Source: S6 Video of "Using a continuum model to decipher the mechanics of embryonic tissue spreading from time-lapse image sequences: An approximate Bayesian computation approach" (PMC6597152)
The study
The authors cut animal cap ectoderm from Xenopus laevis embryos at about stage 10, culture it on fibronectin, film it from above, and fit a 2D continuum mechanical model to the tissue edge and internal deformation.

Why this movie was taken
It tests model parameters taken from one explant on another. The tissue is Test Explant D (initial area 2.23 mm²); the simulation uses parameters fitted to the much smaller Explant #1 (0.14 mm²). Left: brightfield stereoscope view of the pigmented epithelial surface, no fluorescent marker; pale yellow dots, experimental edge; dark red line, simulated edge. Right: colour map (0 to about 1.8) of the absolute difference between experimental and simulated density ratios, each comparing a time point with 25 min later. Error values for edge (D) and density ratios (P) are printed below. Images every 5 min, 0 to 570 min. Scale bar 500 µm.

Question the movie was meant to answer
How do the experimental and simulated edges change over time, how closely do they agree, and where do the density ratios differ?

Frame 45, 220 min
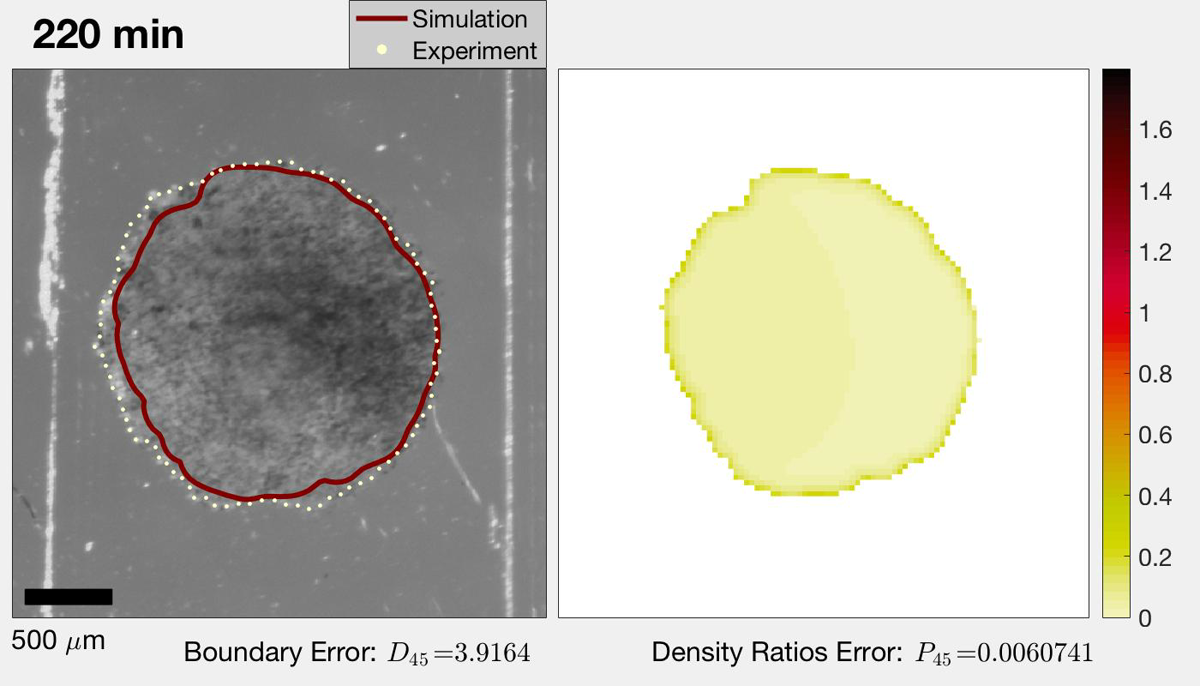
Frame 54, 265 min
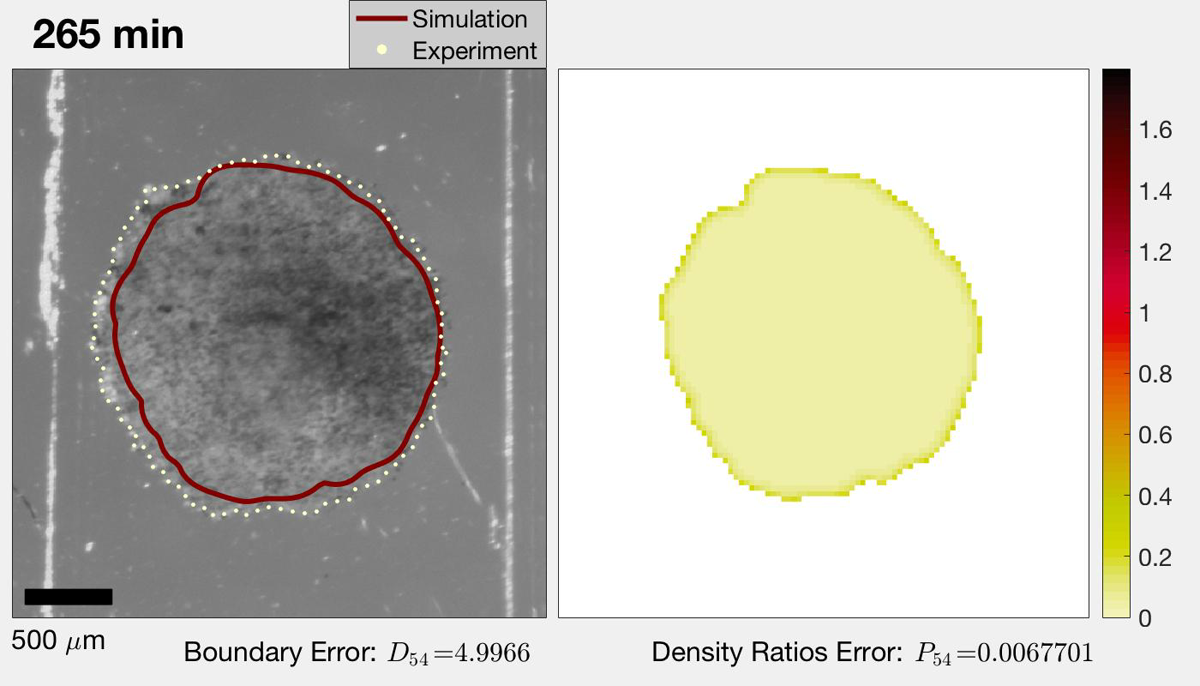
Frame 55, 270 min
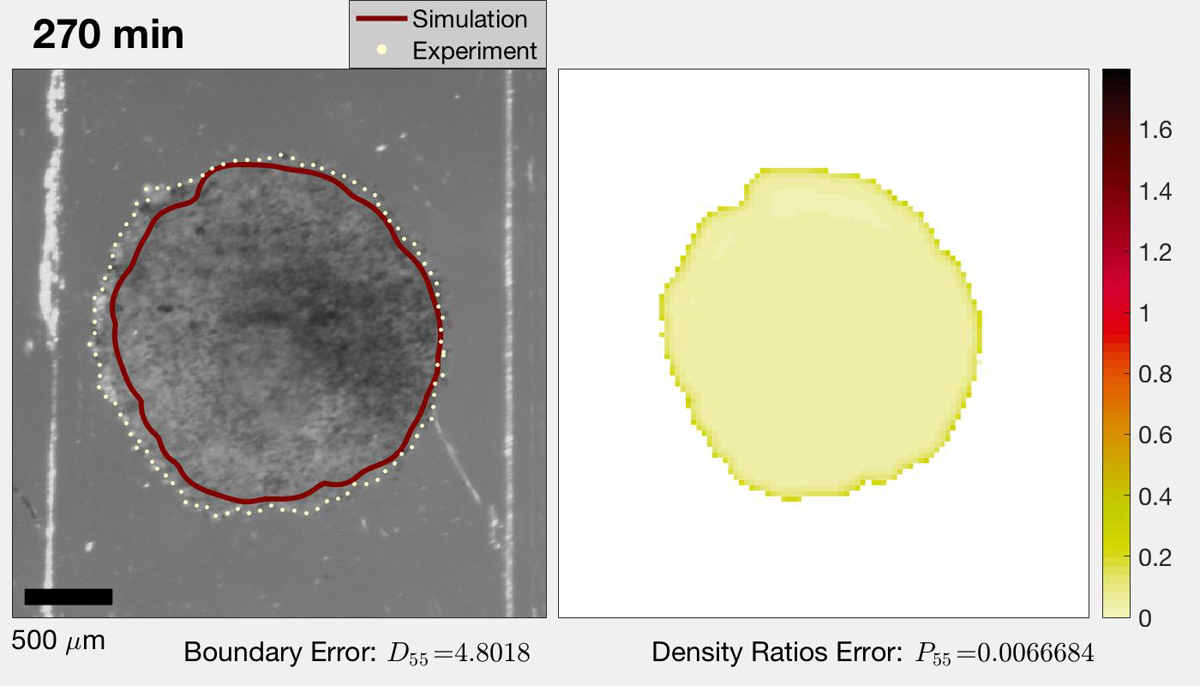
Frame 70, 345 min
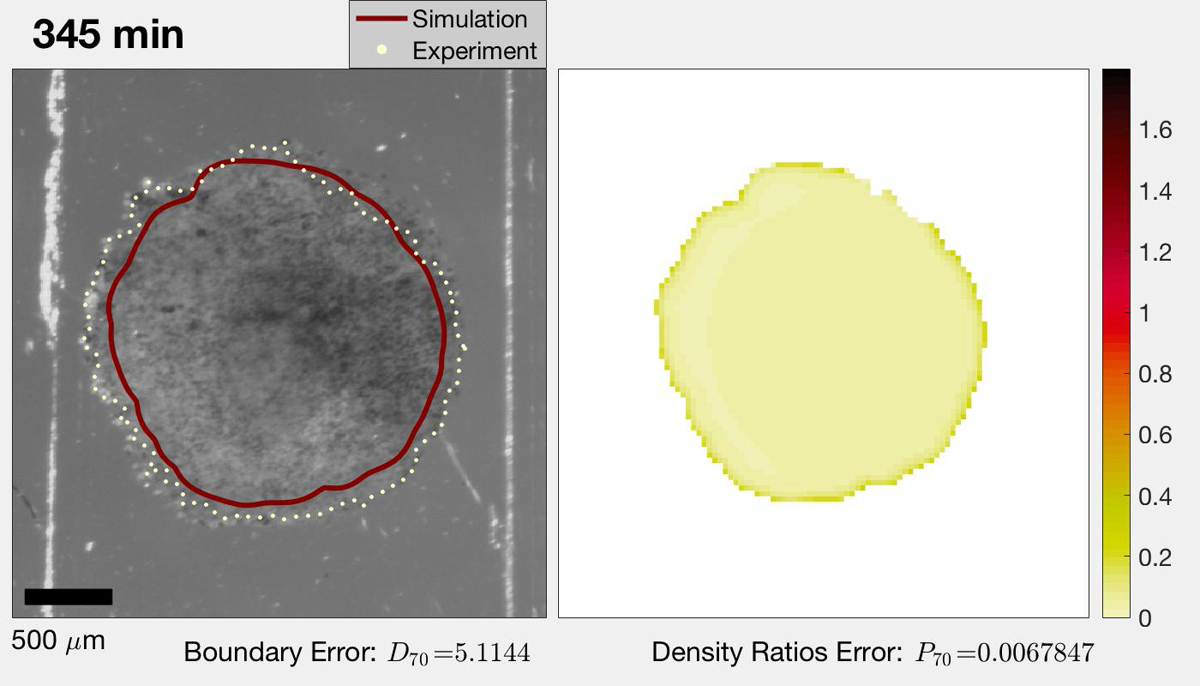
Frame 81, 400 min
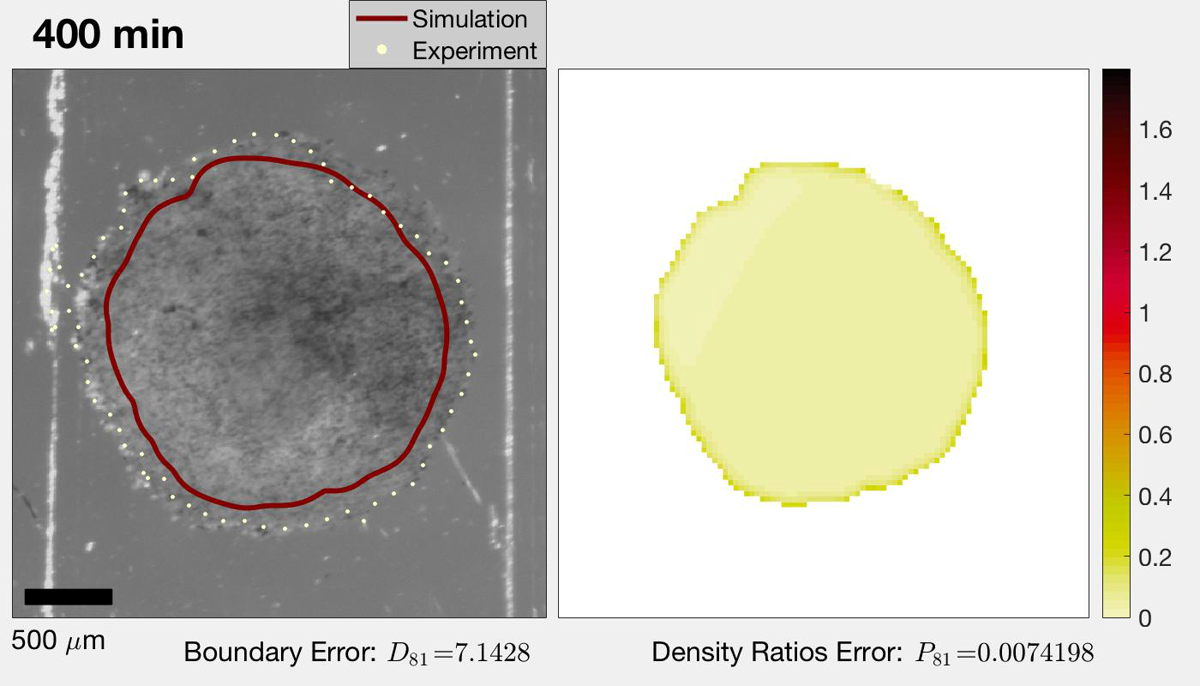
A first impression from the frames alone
Three marks in the pale half seem to stay fixed, or drift slightly inward, while the sheet around them roughly doubles in area. By eye in the close-ups, the dark mark near the pale flank, the dark spot below the original notch and a small bright spot keep almost the same positions from about 220-265 min to 570 min. The spacing between the two dark marks hardly changes, and the one nearest the flank seems to shift slightly toward the centre. Meanwhile the visible margin beyond them keeps advancing. If these are epithelial pigment, they mark a local zone that does not stretch, or even moves inward, which conflicts with the near-uniform expansion in my notes. If they are deep cells anchored to fibronectin, or debris under the sheet, then the epithelium is sliding over a stationary object. That would directly show that the layers, or sheet and substrate, slip past each other, which a single-layer 2D model cannot represent. Optical dirt or a dish blemish is the plain alternative. Positions were judged by eye, not tracked.

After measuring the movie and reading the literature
Specks stay still while frog skin slides past
In one spreading frog-embryo skin explant, 10 of 192 tracked features (about 8 separate marks) stayed nearly still for four hours while the pigmented sheet around them moved outward, most likely because they are specks on the dish or loose debris and not part of the sheet.

What cannot be tested here comes first: there is no depth information, no image of the empty dish and no label for either cell layer. What the marks are is therefore inference; how they move is measured.

The first reader's eye was good. In Test Explant D, a scan that did not use the reader's positions found 10 of 192 tracked features, about 8 separate marks, that hardly moved between frames 60 and 110 while the pigment around them moved outward. All three named marks are among them. The bright spot moved about 1 px while its surroundings moved 28 px, roughly 160 µm. The marks also appear in S5, the same footage with another overlay.

One reading can be dropped. The pale half is not unstretched: its pigment texture gains 6-12% in area per hour, although late in the film it is somewhat slower than the other half. The marks are simply not part of that texture.

Of five usable marks followed from frame 28 to 113, three stay near-fixed in the frame of the dish and two, A and B, shift inward by about 80 and 65 µm, mainly in the first six hours. The bright spot is best explained as a speck on the dish or something stuck to it. Three of three clean control specks, first seen on bare plastic, stay visible after the sheet covers them (two also as kymographs), a thick scratch shines through Explant 17, and Explant 8 has 6 fixed bright features within its sheet. Against this, one thin scratch and one faint speck nearly vanish when covered, and the bright spot's own site was never seen bare.

The dark marks are less certain. Debris or dead cell clumps, stuck or loosely held, is the plainest reading. Deep cells beneath a sliding epithelium remain possible but untested.

Repetition is mixed: 8 of 112 features in Explant 8, 1 of 203 in Explant 17 and 0 of 204 in Explant C. That pattern suits incidental specks better than a general property of the tissue, which is inference.

The wider claim, that layers slip past each other and defeat a single-layer model, is not supported. A spreading explant must move over its dish, and the model already includes that motion with adhesion. A caution remains: marks that do not move with the epithelium could locally bias pigment registration. I did not measure such a bias. The paper does not report the marks, and five short searches found no match.

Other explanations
Non-stretching or inward-moving epithelial zone: below 0.03. For: late strain in the pale half is somewhat lower. Against: that half still expands and its texture moves outward around the marks.

Deep cells held on fibronectin under a sliding epithelium, for the dark marks: about 0.2, untested. For: static or inward motion under moving pigment. Against: only isolated spots; high contrast; no depth data.

Dust or blemish in camera or lens: about 0.05. Against: A and B move 11-14 px, and bright, A2 and C fit the dish frame; but the dish drift over frames 28-113 is only about 2 px, so for those three this rests on a small difference.

Tracking, overlay or compression artefact: below 0.02. Against: same marks in S5 with a different overlay, visible by eye.

Oblique-view height shift as the tissue thins: untested; seems too small for 80 µm (inference).

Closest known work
PMC6597152, the source, is the only paper opened: same footage and pigment-based strain maps; it does not report marks that stay behind. Left as new is only a caution about footage of this kind. Seen as search openings only, not read: PMC4865533 (radial intercalation in amphibian epiboly; movement between layers), PMC5106510 (Xenopus neural tube; deep cells pull superficial cells, so layers are coupled), PMC10482390 (extrusion of Xenopus multiciliated cells, a later stage). Five searches gave no description of static marks in spreading animal caps; this is a limited search.

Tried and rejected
Short-step tracking gave drifting paths and was replaced by 25 min steps and dish-corrected centroids. A check returned nothing; the faster rerun used a loose correlation limit and let in tracks that moved faster than the sheet. The stricter rule in a check removes these, but also drops some possibly real cases, such as a dark mark at (246,478) in Explant 17 (correlation 0.79). One dish landmark (top right) locked on poorly. The scale-bar measurement in a check failed. Maxima in checks were contaminated by overlay dots and edge cells, so kymographs and dish-corrected medians were used.

